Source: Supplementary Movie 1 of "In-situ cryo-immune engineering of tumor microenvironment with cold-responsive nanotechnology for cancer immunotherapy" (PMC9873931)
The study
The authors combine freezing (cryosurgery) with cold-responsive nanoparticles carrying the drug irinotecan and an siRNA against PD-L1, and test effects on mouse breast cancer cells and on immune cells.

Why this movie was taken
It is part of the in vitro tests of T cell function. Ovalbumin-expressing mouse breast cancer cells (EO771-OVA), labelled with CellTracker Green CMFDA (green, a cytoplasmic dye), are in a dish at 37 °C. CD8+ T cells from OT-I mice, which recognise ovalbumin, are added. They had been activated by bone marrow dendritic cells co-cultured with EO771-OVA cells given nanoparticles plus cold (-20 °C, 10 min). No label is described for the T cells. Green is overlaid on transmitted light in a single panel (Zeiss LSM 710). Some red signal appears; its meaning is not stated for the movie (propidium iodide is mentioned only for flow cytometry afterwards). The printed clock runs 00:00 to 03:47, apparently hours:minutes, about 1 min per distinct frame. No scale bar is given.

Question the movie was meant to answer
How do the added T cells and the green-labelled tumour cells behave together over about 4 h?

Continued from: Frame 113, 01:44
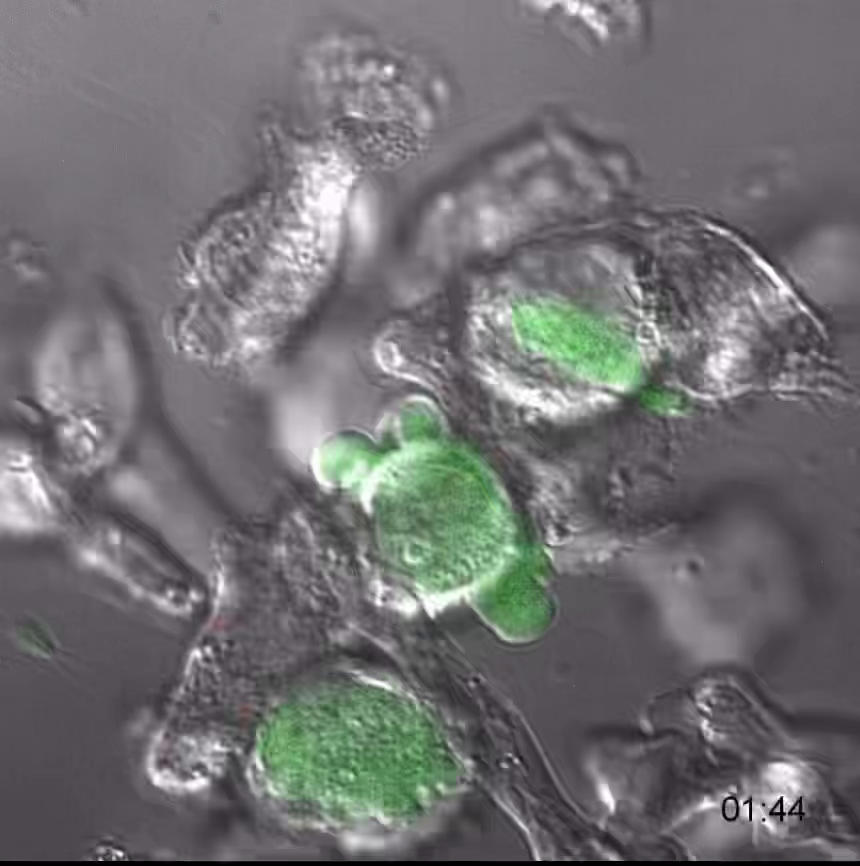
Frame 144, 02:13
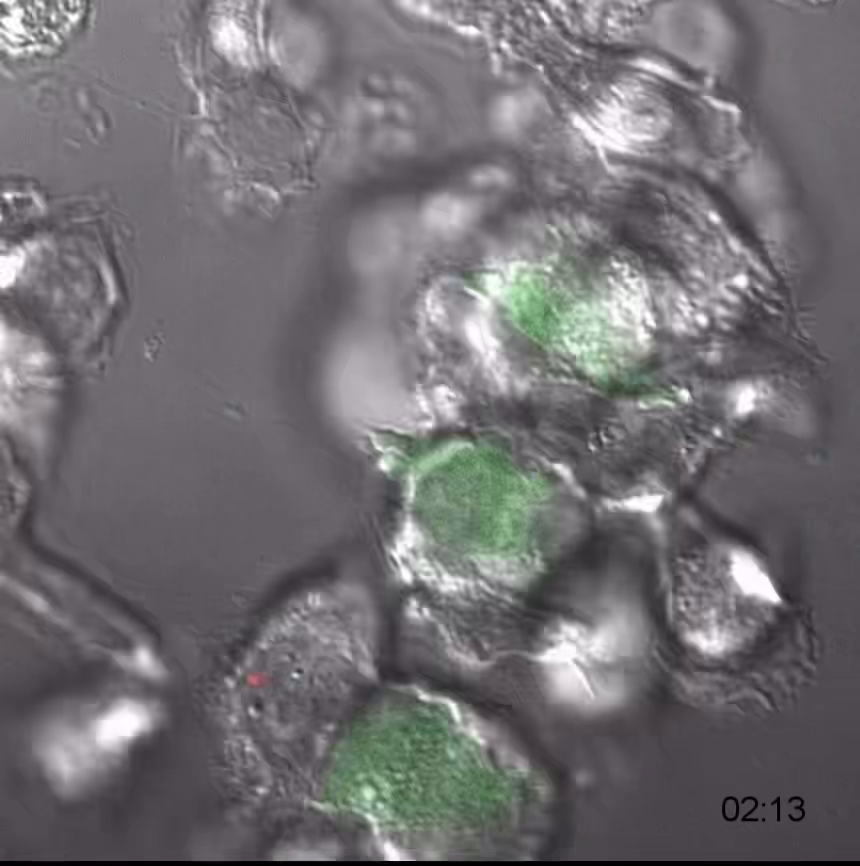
The middle tumour cell eases its blebbing without bursting, then resumes it within this interval. Its large lower lobe shrinks through 01:45–01:48 and the cell is angular at 01:53, with only small knobs until about 02:01, partly under overlapping neighbours. Small blebs reappear from about 02:02, lobes stud several sides at 02:07, and a pair of rounded blebs projects from one corner at 02:10–02:11 before shrinking to pointed processes at 02:13. The lull of about 12 minutes could mean partial repair of cortex–membrane attachment or squeezing by neighbours; it is too short to argue against apoptosis, which stays a strong candidate.

The left cell blebs as well: one bleb at 01:45, others at 01:54–01:55, and rounded ones at both ends at 02:07 that have largely withdrawn by 02:11. Such repetition fits sustained stress or early apoptosis better than recovery.

The upper cell's labelled profile widens again by 01:49, so its narrowing at 01:44 was probably overlap or focus. It extends a process from 01:54 that is thin and beaded by 02:04. From 02:07 CMFDA dims in all three cells together, so a shared focus change is likelier than simultaneous leakage. Unlabelled cells keep crowding and exchanging places, with no lethal synapse or lysis resolved.

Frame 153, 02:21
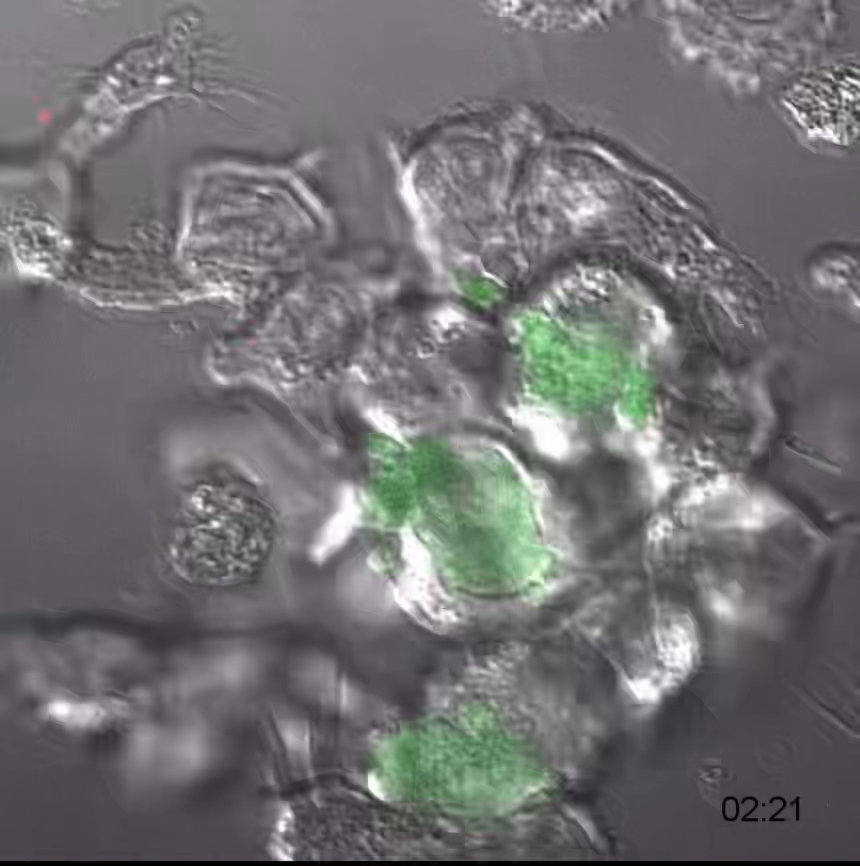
The middle tumour cell keeps blebbing from site to site. A CMFDA-filled knob swells from one flank at 02:14, a smooth round bleb stands out on the opposite side at 02:15, and side blebs persist at 02:16. By 02:18 a lobe bulges at an upper corner, at 02:20 a larger one fills the lower end, and by 02:21 that end has flattened while the upper lobe is prominent again. Cortical contraction is probably driving cytoplasm through successive weak sites. Apoptosis remains a strong candidate, but the retained dye still argues against lysis.

The upper tumour cell's CMFDA now fills only part of a rounded, granular profile. It could be rounding up with its dye unevenly in focus, or be overlapped or wrapped by another cell. A labelled piece looks separate from 02:16 onward, probably the end of its earlier process, perhaps pinched off or nibbled by neighbours, though a thin link cannot be excluded. CMFDA brightens again across the cells by 02:20, so the preceding dimming was probably optical.

A rounded unlabelled cell sits against both tumour cells from 02:18 to 02:20, but no lethal synapse is resolved. The left cell stays compact without large blebs.

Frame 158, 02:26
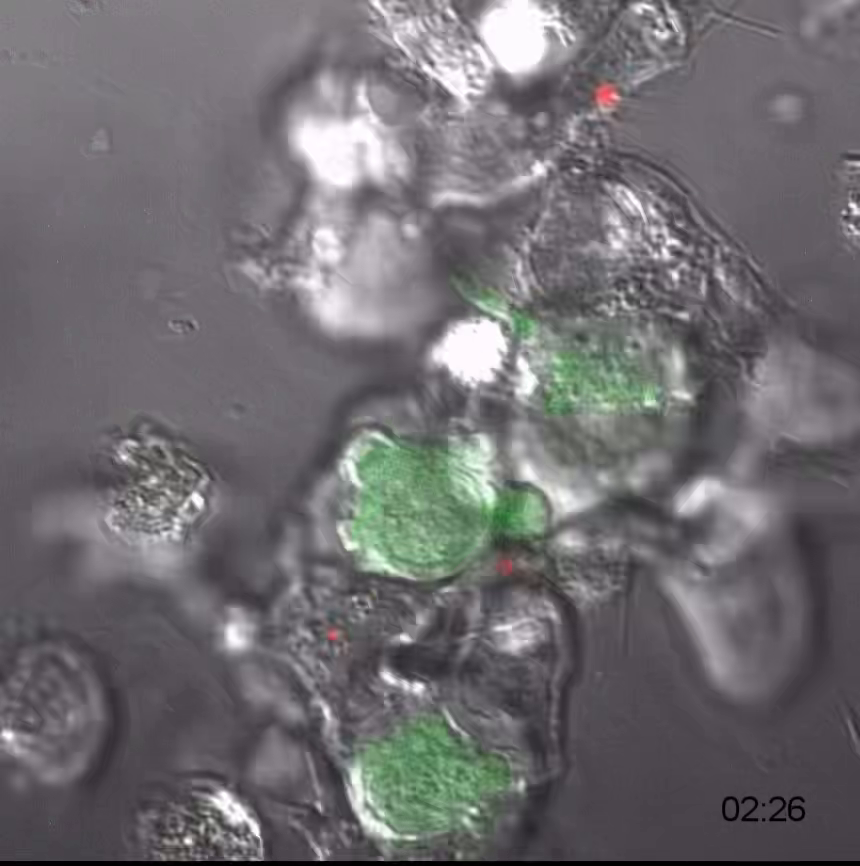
The middle tumour cell intensifies its blebbing, still without lysing. CMFDA-filled blebs rise at two upper sites at 02:22, a lower lobe swells by 02:24, and by 02:26 a necked bulb projects beside smaller blebs around a rounded body. Cortical contraction is probably still driving cytoplasm through shifting weak spots. Apoptosis leads again, but the retained dye argues against membrane rupture.

The upper tumour cell's dye nearly fills its rounded, granular profile at 02:22, so that profile is probably the cell itself, which weakens the engulfment reading. Its CMFDA then turns patchy, a band by 02:26; overlap or focus may explain this, though partial leakage is possible. I may have been wrong to call its outlying piece separate: by 02:26 a strand appears to link it back.

A rounded unlabelled cell sits between the two at 02:22; one, probably the same, stays beside the upper cell through 02:26. That could be T cell engagement, but no synapse is resolved. The red speck beside the middle cell is too small for nuclear staining. The left cell rounds slightly, without large blebs.

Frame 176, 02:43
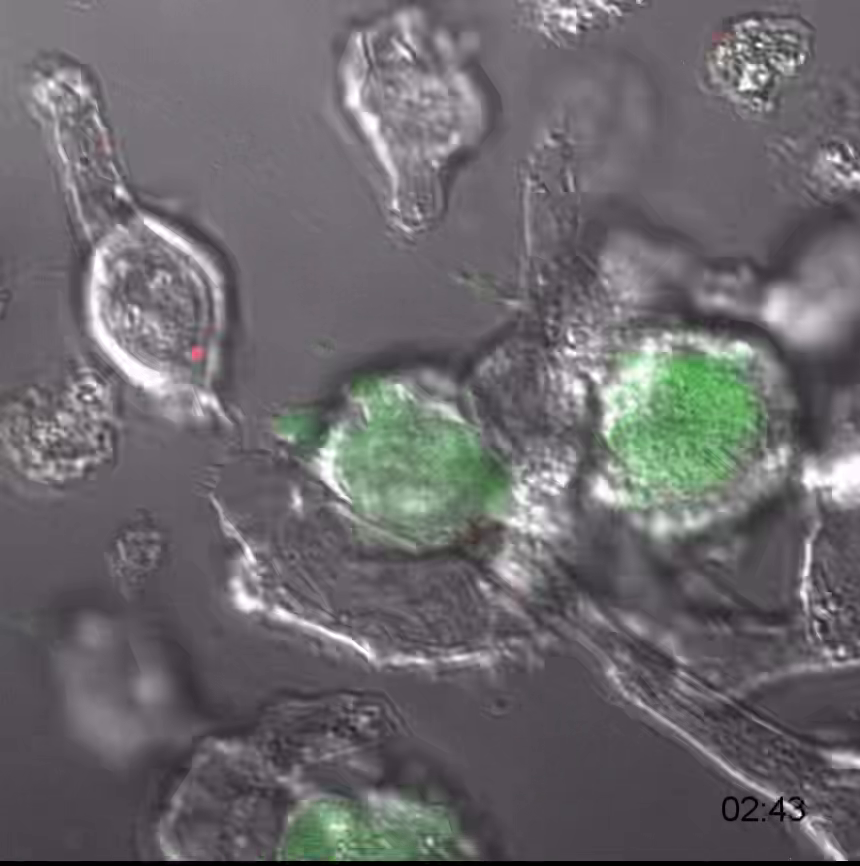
The middle tumour cell is now sustaining its blebbing, and the left one blebs openly too. In the middle cell, CMFDA-filled lobes move from the flank facing the upper cell at 02:29 to the far side by 02:32, a necked bulb reaches toward that neighbour at 02:40, and by 02:43 lobes project on the far side again. The left cell raises knobs at 02:28–02:33, a necked bleb at 02:39 and a large one at 02:42. Repeated cortical detachment and contraction strengthen apoptosis as the leading reading for both. The middle cell's dye looks paler than the upper cell's, so slow leakage is possible, but focus could explain it and no lysis is seen.

The upper cell rounds into a ball filled with bright CMFDA by 02:40, which argues against my leakage concern, and carries a small round bump at 02:42. Its outlying strand stays put and fades as the body moves away, so it is probably membrane left on the dish.

From about 02:39–02:41 a large, spread unlabelled cell curves along the middle cell's underside and stays there; it is longer than that cell's diameter, which suits a carried-over dendritic cell better than a lymphocyte. No synapse is resolved. One red speck stays at the middle cell's edge through 02:41 as neighbours change, so my view that specks mark only unlabelled cells is less secure.

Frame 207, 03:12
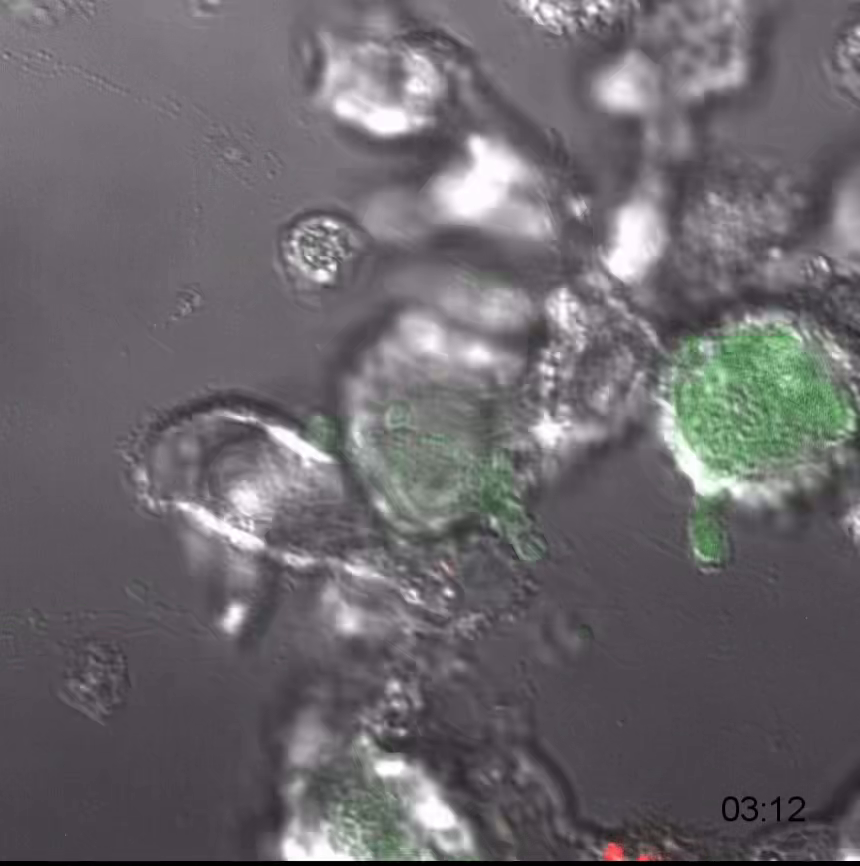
The upper tumour cell now blebs clearly, as its two neighbours already do. Small bulges edge it by 02:52, lobes protrude above and below by 03:07, and a stalked bulb hangs from it at 03:12, all filled with CMFDA. Actomyosin contraction is probably forcing cytoplasm through weak cortex. The middle cell keeps blebbing, with a lobed cluster on one side at 03:08, and the left cell shows rounded lobes at 02:47–02:50, 03:00–03:02 and 03:10.

Unlabelled neighbours hold contact throughout. A granular one, apparently the same cell, stays wedged between the upper and middle cells, and the large spread one stays curved along the middle cell's underside, reshaping as it does so. Such lasting contact could trigger apoptosis if these are T cell blasts, but their size and spread edges fit dendritic cells better. A much smaller round cell, of lymphocyte proportions, touches a middle-cell bleb at 02:50 and soon separates. No synapse is resolved.

CMFDA dims in all three tumour cells around 02:55 as the whole field softens, so most of that loss is optical. By 03:09 the upper cell regains roughly three quarters of its earlier brightness and the middle about half, which leaves slow leakage in the middle cell possible but weakly supported. Larger red patches mark a granular cell at the margin, not these tumour cells' nuclei.

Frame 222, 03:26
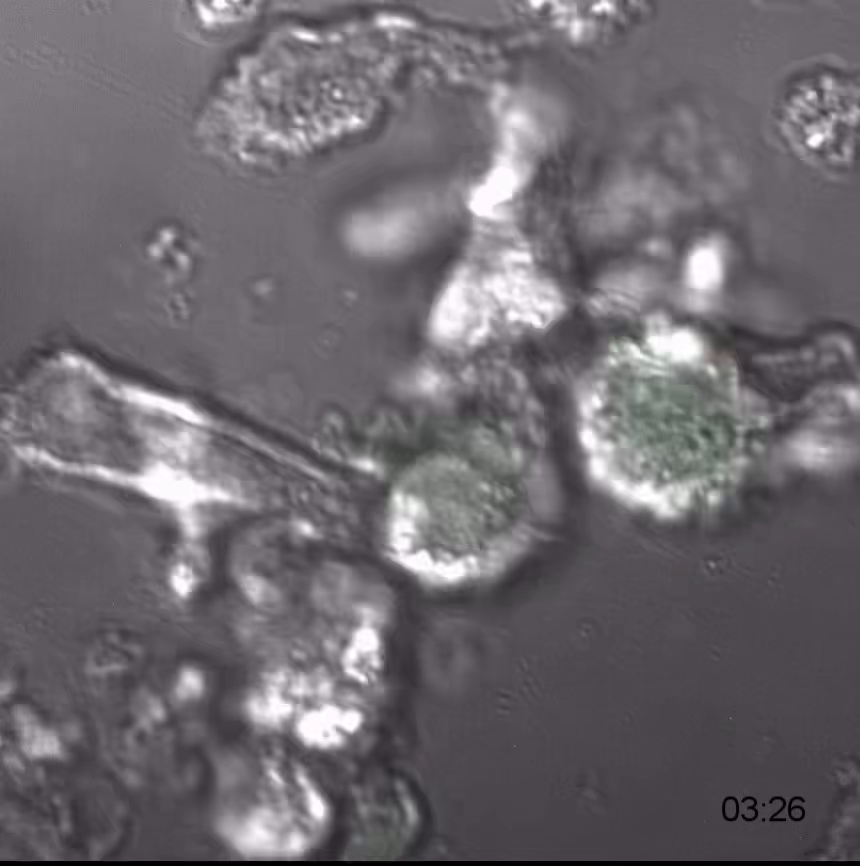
The upper and middle tumour cells stop throwing out large blebs and settle into compact balls, which may mark the waning of apoptotic contraction, though living cells can also quiet down. The upper cell's stalked bulb shrinks to small lobes by 03:14; the body turns irregular, then by 03:23 is a granular sphere with a knobbly rim. The middle cell's bright cluster of blebs at 03:14 breaks into finer ones at 03:16 and is gone from that flank by 03:19. Its sharper, smaller outline suggests that focus or overlap enlarged it at 03:12.

CMFDA falls in both cells from 03:19. A visible rim does not make this leakage, because earlier in the movie dye faded to nothing in cells whose outlines stayed visible and then returned in full. Fine detail softens across the field as the dye falls now, so focus drift is the simplest explanation, with bleaching and leakage possible. Neither cell visibly bursts.

At the left cell's site, CMFDA-filled lobes cluster by 03:18–03:19 with little body visible, which fits fragmentation of that blebbing cell, although crowding makes its identity uncertain. The large unlabelled cell along the middle tumour cell lengthens but keeps touching it, and a granular one, probably the same as before, stays beside the upper cell while changing shape; no lethal synapse is resolved.

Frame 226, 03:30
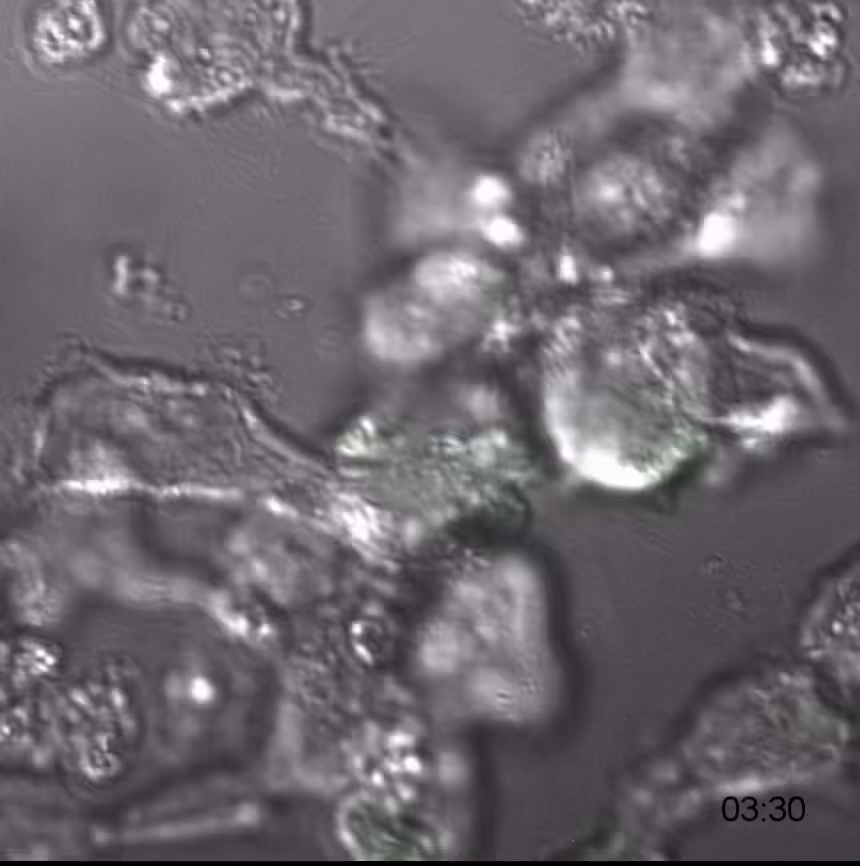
The middle and upper tumour cells lose their compact, rounded form within about two minutes, the strongest sign of late injury so far, though lysis is still unproven. The middle cell bulges small CMFDA-filled blebs by 03:28, so my suggestion that its contraction was waning came too early. It stretches into a ragged, knobbly body at 03:29, and by 03:30 is a pale, granular patch without a clear border. Membrane failure late in apoptosis could do this. Pulling or overlap could too, because the elongated unlabelled cell that has held contact for about 50 minutes tapers directly onto it and lies in line with the stretch.

The upper cell still fills its sphere with CMFDA at 03:28; at 03:29 label remains mainly toward its lower end, with a pale lobe beyond, and by 03:30 only a thin rim is left. Rupture should drain soluble dye throughout, so this lopsided remnant fits better with an unlabelled cell moving in and lifting or displacing the tumour cell from the optical section. Partial leakage or engulfment remains possible. Large unlabelled cells press in from several sides, without a resolved synapse.

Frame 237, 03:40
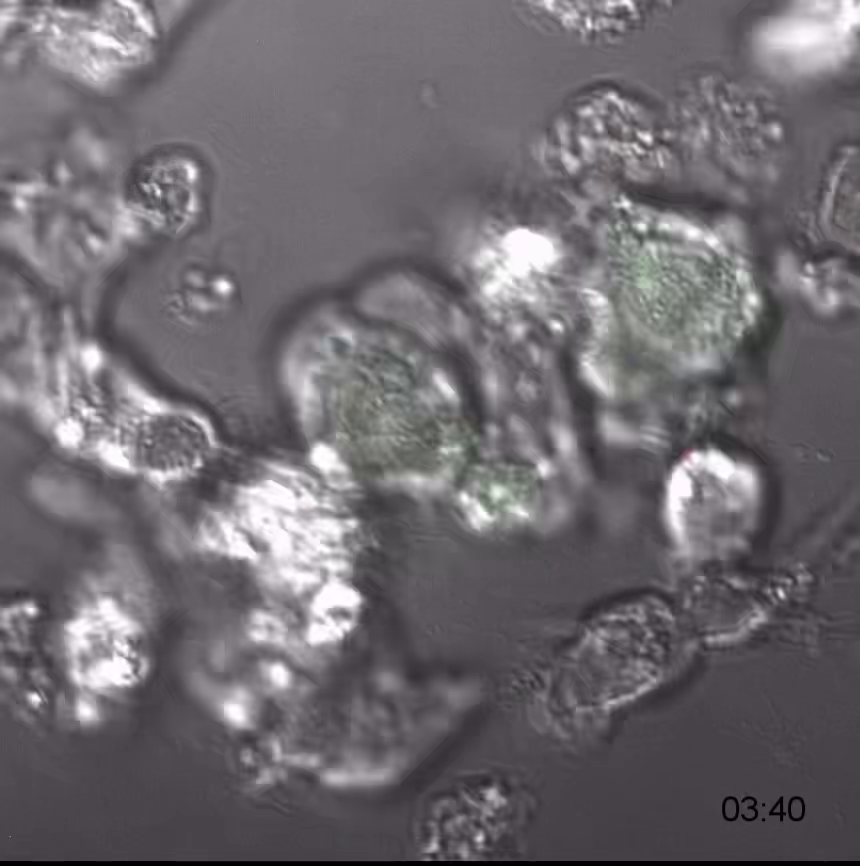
The upper and middle tumour cells both show CMFDA-filled bodies again, so I gave their loss of form at 03:30 too much weight as a sign of late injury. The middle cell is already a compact, knobbly ball by 03:32. The upper cell's label is nearly absent at 03:33–03:34, but by 03:38 a pale labelled ball occupies about the same place. If it is the same cell, it was displaced or covered, because dye lost through rupture would not return.

The middle cell sits inside an unlabelled rim by 03:34, stretches with dye concentrated toward both ends at 03:36, then is round and pale again by 03:40 with a labelled lobe beside it. That lobe could be a bleb or an apoptotic body. The rim could mean phagocytic wrapping by a dendritic cell, but overlap or uneven dye would look similar. Outlines are now about as sharp as around 03:02, when the dye was several times brighter, so leakage or bleaching probably adds to the pallor.

In the group below, small rounded labelled bodies at 03:32–03:34 and 03:39 are probably remains of the left tumour cell. A mobile unlabelled cell carrying a red speck curls beneath the upper cell by 03:36–03:38, probably crawling along it; no lethal synapse is resolved.

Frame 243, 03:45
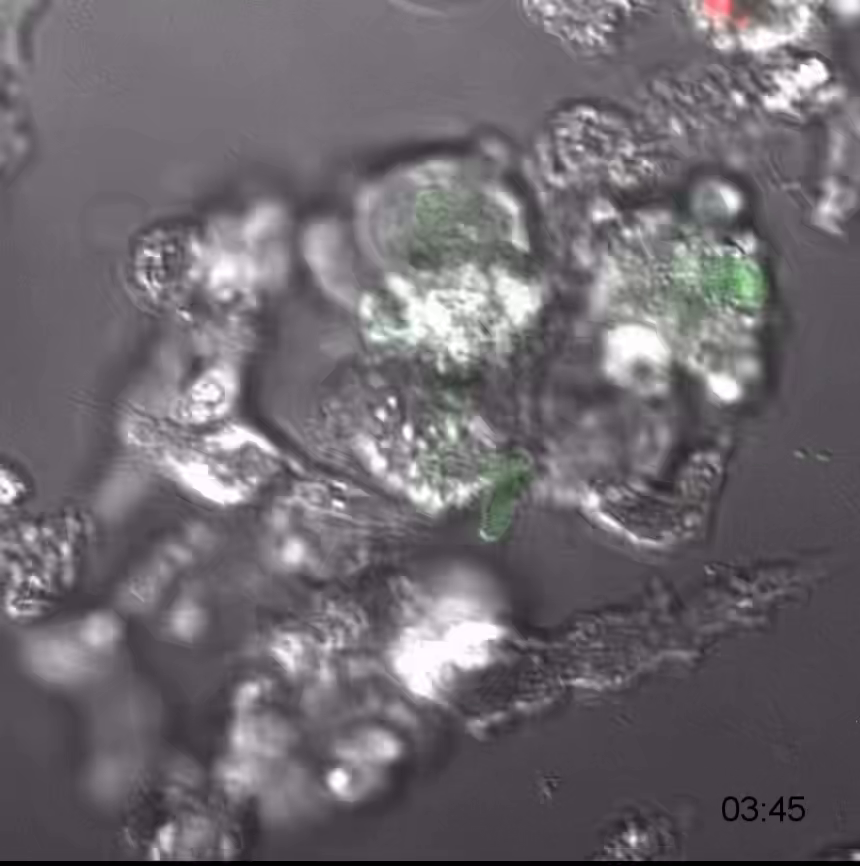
The upper and middle tumour cells now hold CMFDA in uneven patches, which makes apoptotic fragmentation more plausible, though neither is seen to come apart. The upper cell, still a pale ball at 03:41, carries one small, bright labelled knob at its edge; a bright spot stays on it through 03:44 as small rounded blebs gather around the rim. By 03:45 the cell is irregular and granular, with a bright labelled patch on one flank and a smooth bleb that holds little dye. Soluble dye should even out within a connected cytoplasm, so a pale body beside bright patches suggests sealed-off compartments and partial leakage, although thickness, focus or overlap could do the same.

The middle cell raises a labelled dome at 03:42 that shrinks by 03:43. The lobe below it persists and stretches into a tongue by 03:45, so an apoptotic body or tethered remnant fits better than a brief bleb.

The mobile unlabelled cell spreads beneath the upper cell from 03:42 and stays in contact, as a T cell blast or dendritic cell might; no synapse is resolved. Larger red patches again mark a granular cell at the margin, not the tumour cells.

